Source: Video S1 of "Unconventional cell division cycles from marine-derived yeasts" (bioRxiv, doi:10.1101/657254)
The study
The authors cultured fungi from plankton tows, sediment, sponge and coral around Woods Hole, Massachusetts, identified them by DNA sequencing, and filmed isolates at single-cell level to see how they grow and divide. Four melanized fungi ("black yeasts") were chosen for closer analysis and comparison with standard laboratory yeasts.

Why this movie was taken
It is the basic live record of one of the four, Hortaea werneckii, a highly salt-tolerant black yeast. It is a marine isolate with no genetic modification or drug treatment described. Cells lie between a coverslip and an agar pad of the medium type used for isolation (the exact medium is not stated for this movie). Single panel, differential interference contrast (DIC), 40x dry objective; there is no fluorescent marker, so grey levels show cell outlines and relief only, and nuclei are not labelled. Images were taken every 5 min; the printed clock (hours:minutes) runs from 00:00 to 36:00. Scale bar 10 µm.

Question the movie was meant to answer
How do cells of this species grow and divide over time, starting from a single cell: where on the cell does growth occur, where and when do new cells form, and how are they arranged?

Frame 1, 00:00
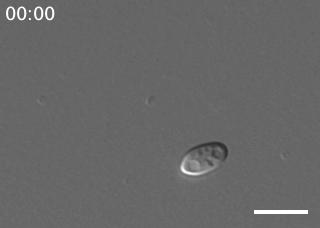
The system is a single yeast-form cell of *Hortaea werneckii*, a black yeast known from other work to tolerate near-saturating salt by accumulating compatible solutes such as glycerol and by building a thick, melanized wall. Its shape is set by that wall: turgor pushes outward, and the cell enlarges only where new wall is delivered and loosened. In better-studied fungi, Cdc42 and actin direct secretion to such sites, and the pattern of delivery separates budding (a new outgrowth through a narrow neck) from fission (elongation, then a septum across the middle). Classical descriptions of *Hortaea* include both septate cells and buds formed at the poles, so the experiment asks which growth and division steps one cell uses, in what order and at which sites.

At the start the cell is an undivided oval, about 9 µm long and 5 µm wide, with no bud, neck or visible septum, so it is probably between divisions. Its long axis already defines two poles. A large rounded body near one pole is probably a vacuole or lipid droplet, and smaller granules fill the rest of the cytoplasm; nuclei cannot be identified. The smooth, intact outline suggests a turgid cell, but one frame cannot show whether it is growing.

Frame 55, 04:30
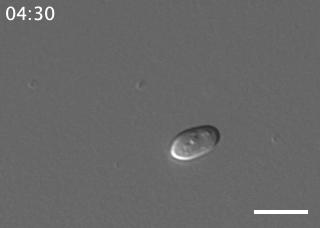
The cell is in a lag phase. It spends four and a half hours remodelling its interior and makes no bud, neck or visible septum. The large rounded body near one pole and the coarse structures at the other are still present at 00:45, but they fade by 01:30. Fine granules then fill the cytoplasm, and by 04:30 it is smoother, with only a few small refractile bodies. A cell newly placed on fresh medium is probably breaking up large vacuoles or consuming stored lipid while it rebuilds its biosynthetic machinery; a focus change could explain part of the difference, but less easily the gradual progression.

Growth is slow but steady: length and width each increase by only about 4-6% and projected area by about 10%, without any change in the oval shape. Such proportionate swelling suggests that wall expansion is not yet concentrated at one pole; isotropic enlargement before septation has also been reported in another *Hortaea* isolate at seawater-like salinity (PMC10512279). Nuclear division could be under way unseen. The cell's displacement is stage drift, since nearby debris moves with it.

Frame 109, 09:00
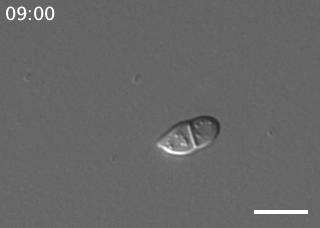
The cell divides by fission, then switches to growth at one pole. A first trace of a cross-wall appears at about 05:25, and by 06:00 a straight septum crosses its middle, at right angles to the long axis, with only about 6-7% lengthening since the start. Mitosis has probably placed a nucleus on each side, and an actomyosin ring probably guided septum synthesis, as in other fungi; neither is visible here. The granules gathered near mid-cell at 05:15 may be organelles being rearranged for division.

The two compartments stay attached, and growth speeds up. From 06:45 to 08:15 projected area rises by about 10%, as much as in the first four and a half hours, and a shallow notch forms where the septum meets the side wall, suggesting that turgor is rounding each compartment while the septum holds the waist.

Between 08:15 and 09:00 one compartment pushes out a narrow point at the pole opposite the septum, while its sister's pole remains round. Secretion and wall loosening have probably focused there. This could be the first bud or the start of a tapered, hypha-like tip; no neck is resolved yet.

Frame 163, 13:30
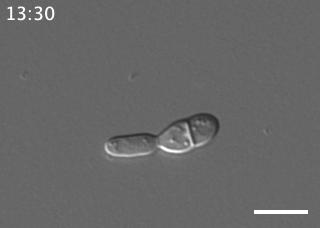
The pole-forming compartment now buds, which settles the earlier ambiguity: the point was a bud, not a hyphal tip. By 09:45 a small knob sits beyond a narrow neck, and by 10:30 it is nearly round, about 4 µm long. The bud then lengthens to about 6 µm by 11:15 and nearly 10 µm by 13:30, while its width stays near 4 µm. It therefore swells in most directions first, then elongates into a rod, with extension slowing after 11:15. Secretion has probably become concentrated at the bud's far end, although its filled-out shoulders near the neck suggest some side-wall expansion too.

The neck stays narrow, probably because its wall is reinforced; in other budding fungi, septins help organize this region. The mother compartments barely change size, so new growth goes into the bud, whereas the sister has no bud yet. No septum is visible within the bud, and neither nuclear entry nor closure of the neck can be judged.

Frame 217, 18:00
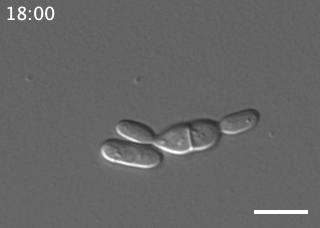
Both compartments are now budding, so the septated pair works as a bipolar mother with two growth sites facing away from the shared septum. The sister starts its first bud by 15:00, about six hours after its partner did, which suggests that each compartment runs its own cycle, probably with its own nucleus.

Between 15:00 and 15:45 the first daughter shifts and tilts off the mother's axis as a new bud appears at the same pole. The daughter has apparently separated, probably after a septum closed the neck and wall enzymes loosened it, and the new bud may have pushed it aside. Reuse of this pole, roughly seven hours after its first bud, suggests that a polarity landmark persists there; *Hortaea* is known to bud repeatedly from one site.

Both new buds repeat the knob-then-rod sequence, reaching about 7.5 µm. The released daughter grows slowly to about 11 µm and widens slightly, with no septum or bud yet visible.

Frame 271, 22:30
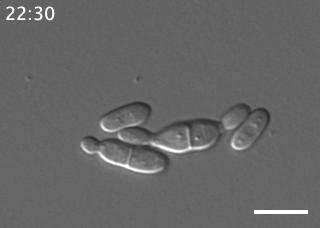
The first daughter now repeats its mother's programme, dividing by fission before it buds. A faint septum crosses its middle by 20:15 and is distinct by 21:00. The halves stay joined. The pole away from the birth end narrows to a point by about 21:25, carries a knob by 21:45 and a bud of about 3 µm by 22:30. Septum to pointed pole takes a little over 1 h, against about 3 h in the founder, perhaps because this cell was already growing actively. Medial septation before polar budding therefore looks like a heritable sequence, not a one-off response to plating.

The septated mother releases another daughter at each end. Between 20:15 and 21:00 both swing aside as new buds appear at the same poles, the third at one and the second at the other. Intervals of about 5-6 h support persistent polar landmarks. The two compartments now bud nearly together, so my earlier inference of independent cycles is weakened; the sister may simply have missed the first round. The newly released daughters, about 9-10 µm long, show no clear septum yet.

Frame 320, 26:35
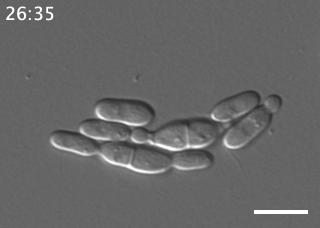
The first daughter becomes a two-ended mother like the founder. Its first bud lengthens into a rod about 9 µm long, while its other compartment forms a point at the birth end by 24:30, a knob by 25:15 and a rod of about 7.5 µm by 26:35. This second site starts nearly 3 h after the first, so the stagger seen in the founder recurs, perhaps because the birth-scar pole takes longer to become competent for polarized secretion.

The founder keeps reusing its poles. By 25:55 a new bud appears between one compartment and its third daughter, pushing that daughter outward; it is a knob by 26:35. The roughly 5 h interval holds. At the opposite pole the daughter tilts away, and a tiny projection may be the next bud.

The daughter released earlier at that end also buds from one pole, with no clear septum visible. Unless a septum is tilted or out of focus, this weakens my claim that septation must precede budding. The other released daughter reaches about 11 µm and may show a faint midline.

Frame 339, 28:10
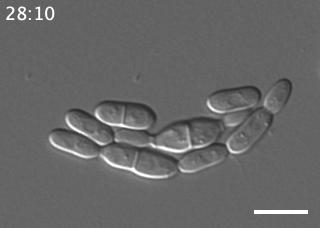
Siblings of similar age are taking different routes. The founder's second released daughter builds a cross-wall: none is distinct at 27:40, a faint septum crosses it by 27:55, and it is clear by 28:10. The midline I suspected at 26:35 was therefore probably not a septum. Septum formation looks quick compared with growth, perhaps because ring-guided wall synthesis is confined to one plane. The sibling at the opposite end instead extends its bud from a 3 µm knob to about 7 µm, still with no visible septum, so medial septation is probably not an obligatory step before budding.

The founder's new bud lengthens to about 6.5 µm, tilting the previous daughter. At its other pole, the tiny projection is now clearly a bud, partly hidden beneath its neighbours.

The first daughter's second bud reaches about 9 µm, then swings abruptly between 27:40 and 27:55. Neck-wall separation is likely, although crowding could contribute; no replacement bud is visible yet.

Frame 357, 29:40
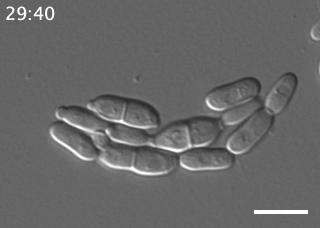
Several cells start new buds, extending both routes seen so far. The septated daughter tapers at one pole by 29:25 and carries a knob there by 29:40, about 1.5-2 h after its cross-wall appeared, close to the first daughter's timing. Its younger sibling forms a knob at its outer pole over the same interval with no visible septum. That agrees with septation being optional before budding, although this cell lies at an angle where DIC gives a cross-wall little contrast. The narrow points suggest tightly focused secretion and wall loosening.

At the opposite end, the unseptated sibling closes off its bud: a thin wall becomes visible across the neck from 29:30, while its own middle shows none. 

Another small bud appears by 28:55, where the first daughter's pole meets its released rod, and reaches about 3 µm by 29:40 as the rod tilts away. It is probably the first daughter's replacement bud, about 7 h after the previous one, as in the founder; crowding hides the neck, so the neighbouring sibling could be its mother.

The founder's two current buds lengthen to about 8-9 µm, while its septated body barely enlarges. From about 29:20 a separate group of cells enters from outside the field; those cells do not descend from the founder.

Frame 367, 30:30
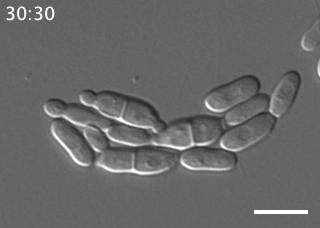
The septated daughter becomes a two-ended mother almost at once. While its first knob rounds up to about 3 µm, its other compartment tapers by 30:05 and carries a 2 µm knob by 30:30. The second bud trails the first by less than an hour, against about 3 h in the first daughter and 6 h in the founder, so the two poles follow no fixed stagger and a birth-scar pole need not mature slowly. Each compartment probably polarizes its own secretion once the septum isolates it. Its unseptated sibling's knob also swells to about 4 µm, still in the rounded phase before elongation.

The small crowded bud lengthens to about 5 µm, but the first daughter's adjacent pole tip now looks bare, which weakens my assignment of it as that cell's replacement bud; its mother remains unresolved.

At the opposite end, the bud on the unseptated sibling splits from its mother. The cross-wall in its neck stays distinct until 30:00; the bud then hinges open about one edge of the neck by 30:05 and swings back to a new angle at 30:15, as neighbouring rods realign. A wall is thus built across the neck before it gives way, probably by enzymatic splitting that also frees packing strain built up by growth.

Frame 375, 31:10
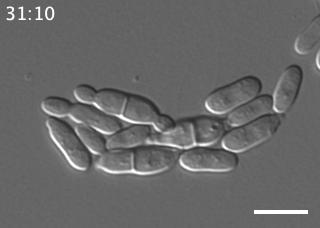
The founder probably releases its next daughter at the crowded pole, while several younger buds keep growing. The 8 µm rod lies almost end to end with the founder's tapered tip until 30:55. By 31:05 its neck-side end has swung off that axis and stays displaced at 31:10, an abrupt move that fits splitting of the neck wall and release of packing strain. About 5 h after this bud appeared, the pole interval holds again, though no replacement bud is clear.

The unseptated sibling's bud grows from a 4 µm knob into an oval about 5 µm long, so growth is shifting toward the tip. The septated daughter's two buds are still rounding up, reaching about 4 and 3 µm.

The small crowded bud reaches about 7 µm, its inner end still beside the first daughter's pole; that keeps this cell a plausible mother. The oldest released rod narrows at its outer pole, possibly the start of polarized growth there.

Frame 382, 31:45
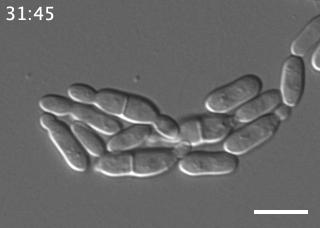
Three more poles start buds, and two look like reuse of earlier sites. A knob of about 3 µm comes into view between 31:20 and 31:45 at the first daughter's birth-end pole, beside its second rod. It follows that bud by roughly 7 h and is probably its replacement, although the founder lies close enough to be an alternative mother. At the far end of the founder's chain, the sibling makes a 2 µm knob at the pole where its previous bud split off, about 5.5 h after that bud began. The knob displaces the inner end of the released rod, whose outer tip meets a cell of the second colony by about 31:40, so two pushes now act on it.

The oldest released rod's narrowed pole becomes a 2 µm knob, confirming polarized growth there, again with no visible septum.

The septated daughter's buds move from rounding to elongation, each now about 5 µm. Its inner bud presses toward the founder, which slides steadily outward by about 1 µm. The gradual motion fits pushing by growth better than sudden neck splitting.

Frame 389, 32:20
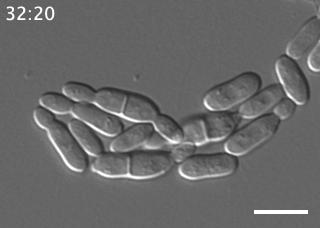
The colony is in a growth phase: existing buds enlarge, and no new pole, cross-wall or abrupt separation appears. The septated daughter's two buds lengthen together from about 5 to 6-7 µm while staying about as wide, as expected if secretion is now focused at their tips. The younger knobs still swell in all directions: the oldest rod's reaches about 4 µm with a clear neck, and the one at the far end of the founder's chain also reaches about 4 µm. The rod beside that knob turns steadily by about 25-30° with its outer tip against the second colony. It is probably levered between the knob swelling at its inner end and the resisting neighbours at the other, since a sudden neck split would have moved it in one jump.

The first daughter's presumed replacement bud reaches about 4 µm and now tapers toward that cell's pole, favouring it over the founder as mother.

The founder slides outward by about another 1 µm as the septated daughter's inner bud extends against it. A blurred body beside the founder's crowded pole becomes better defined; it may be the missing replacement bud, below focus, but its attachment is hidden.

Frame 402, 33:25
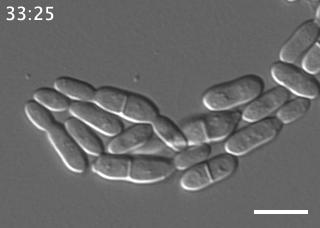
The first daughter's released rod divides internally, while buds elsewhere pass from rounding to elongation. This rod, about 11 µm long with no bud, shows a faint midline by 32:30, a definite cross-wall by 32:50 and a sharp septum by 33:05. It is about 8 h since the rod emerged as a bud, against roughly 11-12 h in the two septated daughters timed earlier, so septation follows no fixed age. Nuclear division probably came first, but is not visible.

The first daughter's replacement bud grows from about 4 to 7 µm, its inner end against that cell's pole, further favouring it as mother. Its elongation tilts the newly septated rod away.

The buds on the oldest rod and at the far end of the chain also lengthen, to about 6-6.5 µm; the latter keeps turning its neighbour, whose outer tip is still held against the second colony. The septated daughter's buds reach about 7.5-8 µm. Its inner bud now overlaps the founder, whose septum hardly moves, so the tip is probably growing over or under that cell; whether it still presses on it cannot be told.

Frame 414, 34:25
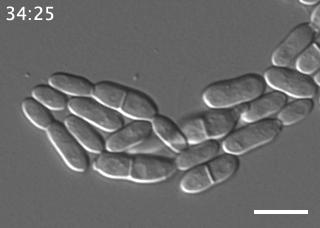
The founder reopens its outer pole, while the colony's other buds mostly finish elongating. From about 33:45 a small protrusion appears between the founder's tapered tip and the adjoining rod, and by 34:25 it is a knob of about 1.5-2 µm. It is probably the next bud, though the rod's nearby end could be its source. The adjoining rod began at this pole as the blurred body seen at about 26:30, so reuse took just over 7 h, against about 6 h for the previous two rounds here; the interval is not fixed, and crowding or nutrient depletion may be slowing it.

The first daughter's replacement bud lengthens from about 7 to 8.5 µm, and the septated daughter's outer bud reaches nearly 9 µm. Its inner bud and the bud at the far end of the chain barely lengthen.

The newly septated rod keeps a sharp cross-wall and two round poles. Over 1.5 h after septation it has no bud, so the septum-to-bud delay also varies.

Rods near the far end slide steadily inward by about 1 µm, probably pushed by the second colony, whose cells press against the outermost rod.

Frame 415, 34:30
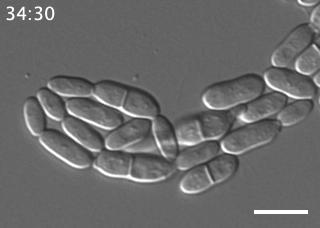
The crowded end of the colony snaps into a new packing within 5 min, far too fast for growth. No cell lengthens measurably and no new septum or bud appears, so this is probably release of elastic strain stored as turgid buds grew against their neighbours. The oldest rod and its bud fold sharply at their junction, by roughly 50°. The unseptated sibling's bud swings its inner end away from that cell's pole, and the septated daughter's inner bud pivots inward about its base. Such hinging fits necks already closed by septa and then split by wall enzymes, although flexing of intact necks cannot be excluded. One split may have triggered the rest, but the order is unresolved.

As the inner bud slides off the founder, the founder shifts inward by about 0.5 µm, so the bud was probably still pressing on it even while overlapping it. The outer rods and the newly septated rod hardly move, arguing against stage or pad movement.

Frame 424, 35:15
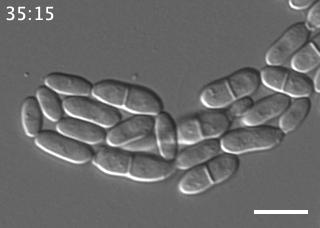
Two rods beyond the founder divide internally almost together, and the founder's outer pole keeps budding. Both rods, about 10-12 µm long, show faint midlines by 34:45 and distinct septa by 35:00, before either carries a clear bud. They belong to different generations: one is the founder's second daughter at this end, begun nearly 14 h earlier, and the other is the first bud of its older sibling, begun about 9 h earlier. Equal age therefore cannot explain the coincidence; similar size could, or chance, and it need not mean cell-to-cell coordination. Mitosis probably came first, although nuclei are not visible.

The knob at the founder's tip swells to about 4 µm, in the rounded phase before elongation, with its neck still too crowded to rule out the adjoining rod as mother. This continued growth and septation argues against general nutrient exhaustion.

At the far end, the sibling's bud swings sharply between 34:40 and 34:45, leaving a small point on the adjacent pole. Neck splitting is likely, roughly 3 h after the bud appeared. In the crowded group, one central rod rotates about 15-20° between 35:10 and 35:15, so packing strain is still being released in jumps. The rod septated by 33:05 remains budless over 2 h later.

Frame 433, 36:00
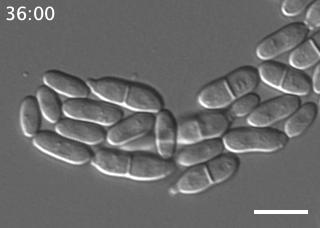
The rod that septated by 33:05 finally buds, so it too follows the founder's fission-then-bud sequence. Its pole beside the first daughter, probably its birth end, tapers by 35:40 and carries a knob of roughly 1 µm by 36:00. From the first trace of the septum to the pointed pole took about 3 h, as in the founder but against little more than 1 h in its mother, so septation probably prepares the compartments without setting a fixed timer for polarized growth.

The septated daughter appears to reopen its outer pole: from 35:40 a small point forms there as the first bud tilts off axis, about 6 h after that bud began. This could be a replacement bud or a neck remnant.

The founder's knob lengthens to about 5.5 µm. It stays at the founder's tip while the adjoining rod slides away by more than 1 µm, which favours the founder as mother and growth as the push.

The two rods septated by 35:00 remain budless. Conversely, three cells that have already budded (the sibling at the far end, the oldest rod and the septated daughter's younger sibling) still show no medial wall, although they now lie at angles where septated neighbours show theirs plainly. Septation before budding is therefore not obligatory.

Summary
*Hortaea werneckii* combines medial fission with polar budding. After about 5 h of slow, even swelling, the founder built a septum across its middle (05:25–06:00). Its two compartments stayed attached, grew faster and became a bipolar mother. One pole budded from about 09:00, the other by 15:00, and both were used again at intervals of roughly 5–7.5 h. Each bud began as a rounded knob on a narrow neck, then elongated into a rod, probably as secretion became focused at its tip. Daughters tilted aside as new buds formed; in one, a wall is visible across the neck (29:30–30:00) before the neck hinges open (30:05).

The first daughter septated by 20:15–21:00 and budded by 21:45; other cells septated around 27:55, 32:50 and 35:00. Three cells budded and still had no septum at 36:00. By then the founder had given rise to about 20 attached or adjacent cell bodies, shaped by pushing growth, sudden pivots (34:25–34:30) and contact with a second colony that entered from outside (29:20 onward). Nuclei, septins and actin were not visible, so their roles are inferred.

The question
The movie answers this clearly for the founder and partly for the species. Most growth goes into buds at the poles. Septated mothers also lengthen slowly: the founder by roughly a third between 06:00 and 20:15, partly as its budding pole tapered, and the first daughter by a similar amount from 20:30 to 36:00. New boundaries form in two places: a medial septum (05:25–06:00), then polar necks facing away from it (09:00–15:00). Released rods lie beside or end to end with their mothers, forming a compact cluster (30:30, 36:00). Other work on this species likewise reports fission followed by budding from the poles, repeated by daughters, and shows that salt alters the balance (PMC10512279); repeated annellidic, bipolar budding is also described (PMC7325687). Here the order is common but not obligatory: four budding cells septated first and three did not. One founder, crowded lineages and unlabelled nuclei leave its frequency and nuclear timing unresolved.

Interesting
1. The founder's septum still holds its compartments together at 36:00, 30 h after it formed, while bud necks apparently separate within hours. The two cross-walls may differ in composition or in delivery of wall-digesting enzymes. I am confident of the persistence, not the cause. Wall stains, electron microscopy and tagged chitinases or glucanases would test this.

2. Septation and budding are loosely coupled: septum to pointed pole takes about 1 to 3 h, and some cells skip septation. Three septated mothers budded from both poles, whereas the unseptated ones clearly budded from only one, so each compartment may run its own polarity site; the second trails the first by under 1 h to 6 h. Confidence is good that septa were absent, moderate for the one-pole rule because one crowded bud has no certain mother. Many lineages with nuclear, septin and membrane markers would test it.

3. Cells pivot abruptly within 5 min, suggesting that neck splitting releases packing strain and arranges the colony. The snaps are clear and one follows a visible neck wall; the enzymatic mechanism is a guess. Second-scale imaging, laser cutting of necks and softer agar would test it.

